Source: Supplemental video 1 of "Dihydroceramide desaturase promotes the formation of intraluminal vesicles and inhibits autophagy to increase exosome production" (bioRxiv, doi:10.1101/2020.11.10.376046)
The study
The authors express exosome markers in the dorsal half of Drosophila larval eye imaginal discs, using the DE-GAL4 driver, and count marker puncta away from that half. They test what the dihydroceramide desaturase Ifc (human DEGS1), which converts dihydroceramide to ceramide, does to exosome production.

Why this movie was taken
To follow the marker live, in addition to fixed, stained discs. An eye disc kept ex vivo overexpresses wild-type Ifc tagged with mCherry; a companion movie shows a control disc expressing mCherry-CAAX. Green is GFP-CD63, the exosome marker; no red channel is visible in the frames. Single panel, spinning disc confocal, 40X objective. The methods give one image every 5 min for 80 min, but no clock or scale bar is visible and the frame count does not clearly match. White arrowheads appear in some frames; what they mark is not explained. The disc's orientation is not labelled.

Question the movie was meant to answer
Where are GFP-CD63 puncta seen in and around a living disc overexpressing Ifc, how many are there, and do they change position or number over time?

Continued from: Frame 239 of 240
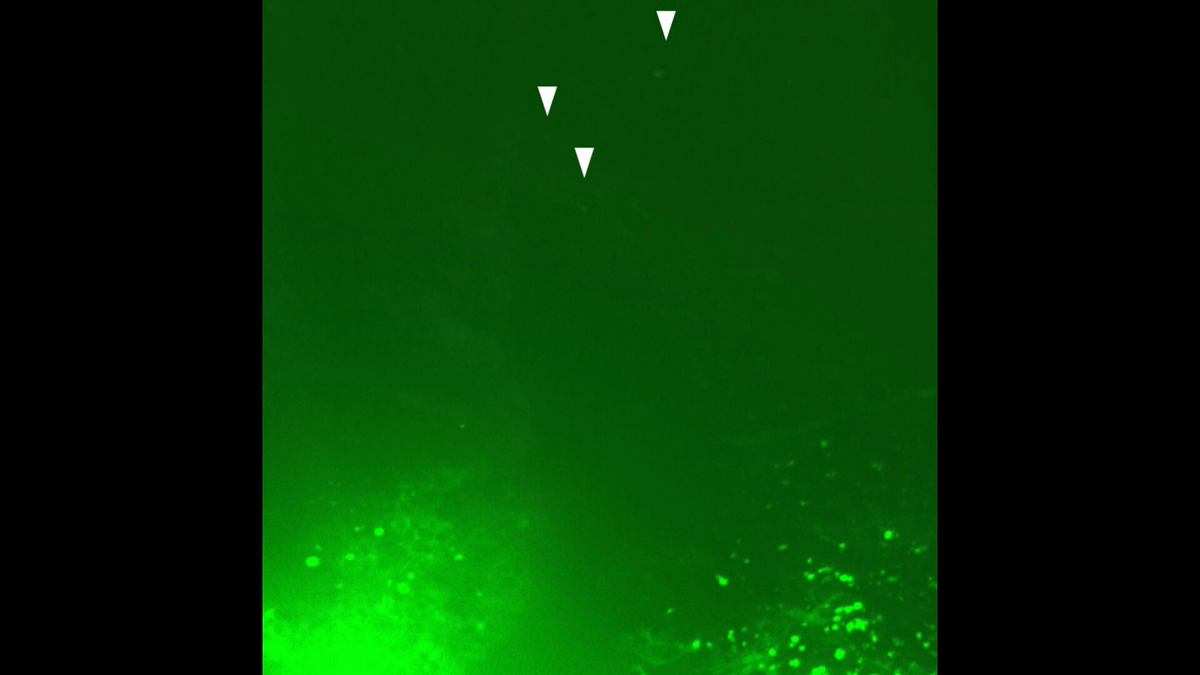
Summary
Dorsal eye disc cells make GFP-CD63, which concentrates in endosomes. Inward budding there forms small vesicles, which become exosomes if the endosome fuses with the plasma membrane. In other cells, ceramide, the product of Ifc, promotes this budding.

The movie holds ten recorded images for 24 frames each. At 5 min per image that is roughly 45 min, but the timing is uncertain. Throughout, most large, probably endosomal compartments stayed in two strongly marked regions and kept their neighbours. From frame 49, the puncta group clearly slid past the nearly stationary brightest tissue, so the disc was deforming or its layers were sliding.

One faint distant punctum moved outward at all nine image changes (frames 1, 72, 120, 192, 239) without splitting or spreading. It was not alone: a much dimmer speck farther out moved in parallel in every image, and a grain nearer the tissue moved outward less. A sharper punctum beyond the brightest tissue, faint early and clear late, barely moved. All could be released vesicles, or marker inside cells. No release was captured.

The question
The movie answers this partly. Most GFP-CD63 puncta, dozens of them, lie in the two strongly expressing regions. Far from these, one punctum is clear in every recorded image and changes position (frames 1, 72, 120, 192, 239). One dimmer speck can be followed throughout and one or two grains beneath the other arrowheads through part or most of the movie (frames 192, 239). The distant count is therefore one clear punctum plus two or three faint ones, mostly present from the start, with no convincing rise. The companion control movie, also ten held images, has one clear distant punctum in a single image (about frames 25 to 49), with nothing as clear recurring. That is in the direction of more distant marker with Ifc, but it compares one disc with one disc, and focus may differ. Nearer the tissue, puncta shift, appear and fade, but focus change confounds their number. The unmarked dorsal boundary and absent cell outlines leave it unclear which puncta are extracellular. Any effect of Ifc requires the fixed-disc counts.

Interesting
1. The distant punctum and the dimmer speck beyond it move in parallel, with steps that roughly halve after the middle of the movie, and marker farther out moves farther. This fits a stretching or sliding tissue layer that is settling, with the spots attached to it, better than a crawling cell. Growth is an unlikely cause in so short a time, since eye discs in one published culture did not grow although glia migrated in them (PMC5042436). High confidence in the shared motion and slowing, moderate in the cause. Test: timed z-stacks with a membrane label, to see whether cells beneath the spots move with them.

2. Distinct puncta in the brightest tissue at least double between frames 1 and 239, while those counted in the puncta group fall by about a third as it slides toward the field's edge. A punctum on the group's inner margin was a faint blur at frame 1 and sharpened as it moved. Tissue tilting into focus probably explains much of this, though endosomes could also be enlarging or clustering through altered ceramide or ex vivo stress. Low confidence in growth. Test: volumetric imaging with Rab7 and lysosome markers, in control and catalytically inactive Ifc discs.

3. One large compartment at the group's outer side appears to jump past its neighbours at frame 49, then stalls at frame 121 and shifts back at frame 169. Repeated departures suggest its own transport, or a place in another cell or layer, though a different compartment may have entered focus at frame 49. Low to moderate confidence. Test: imaging every few seconds, with and without microtubule disruption.

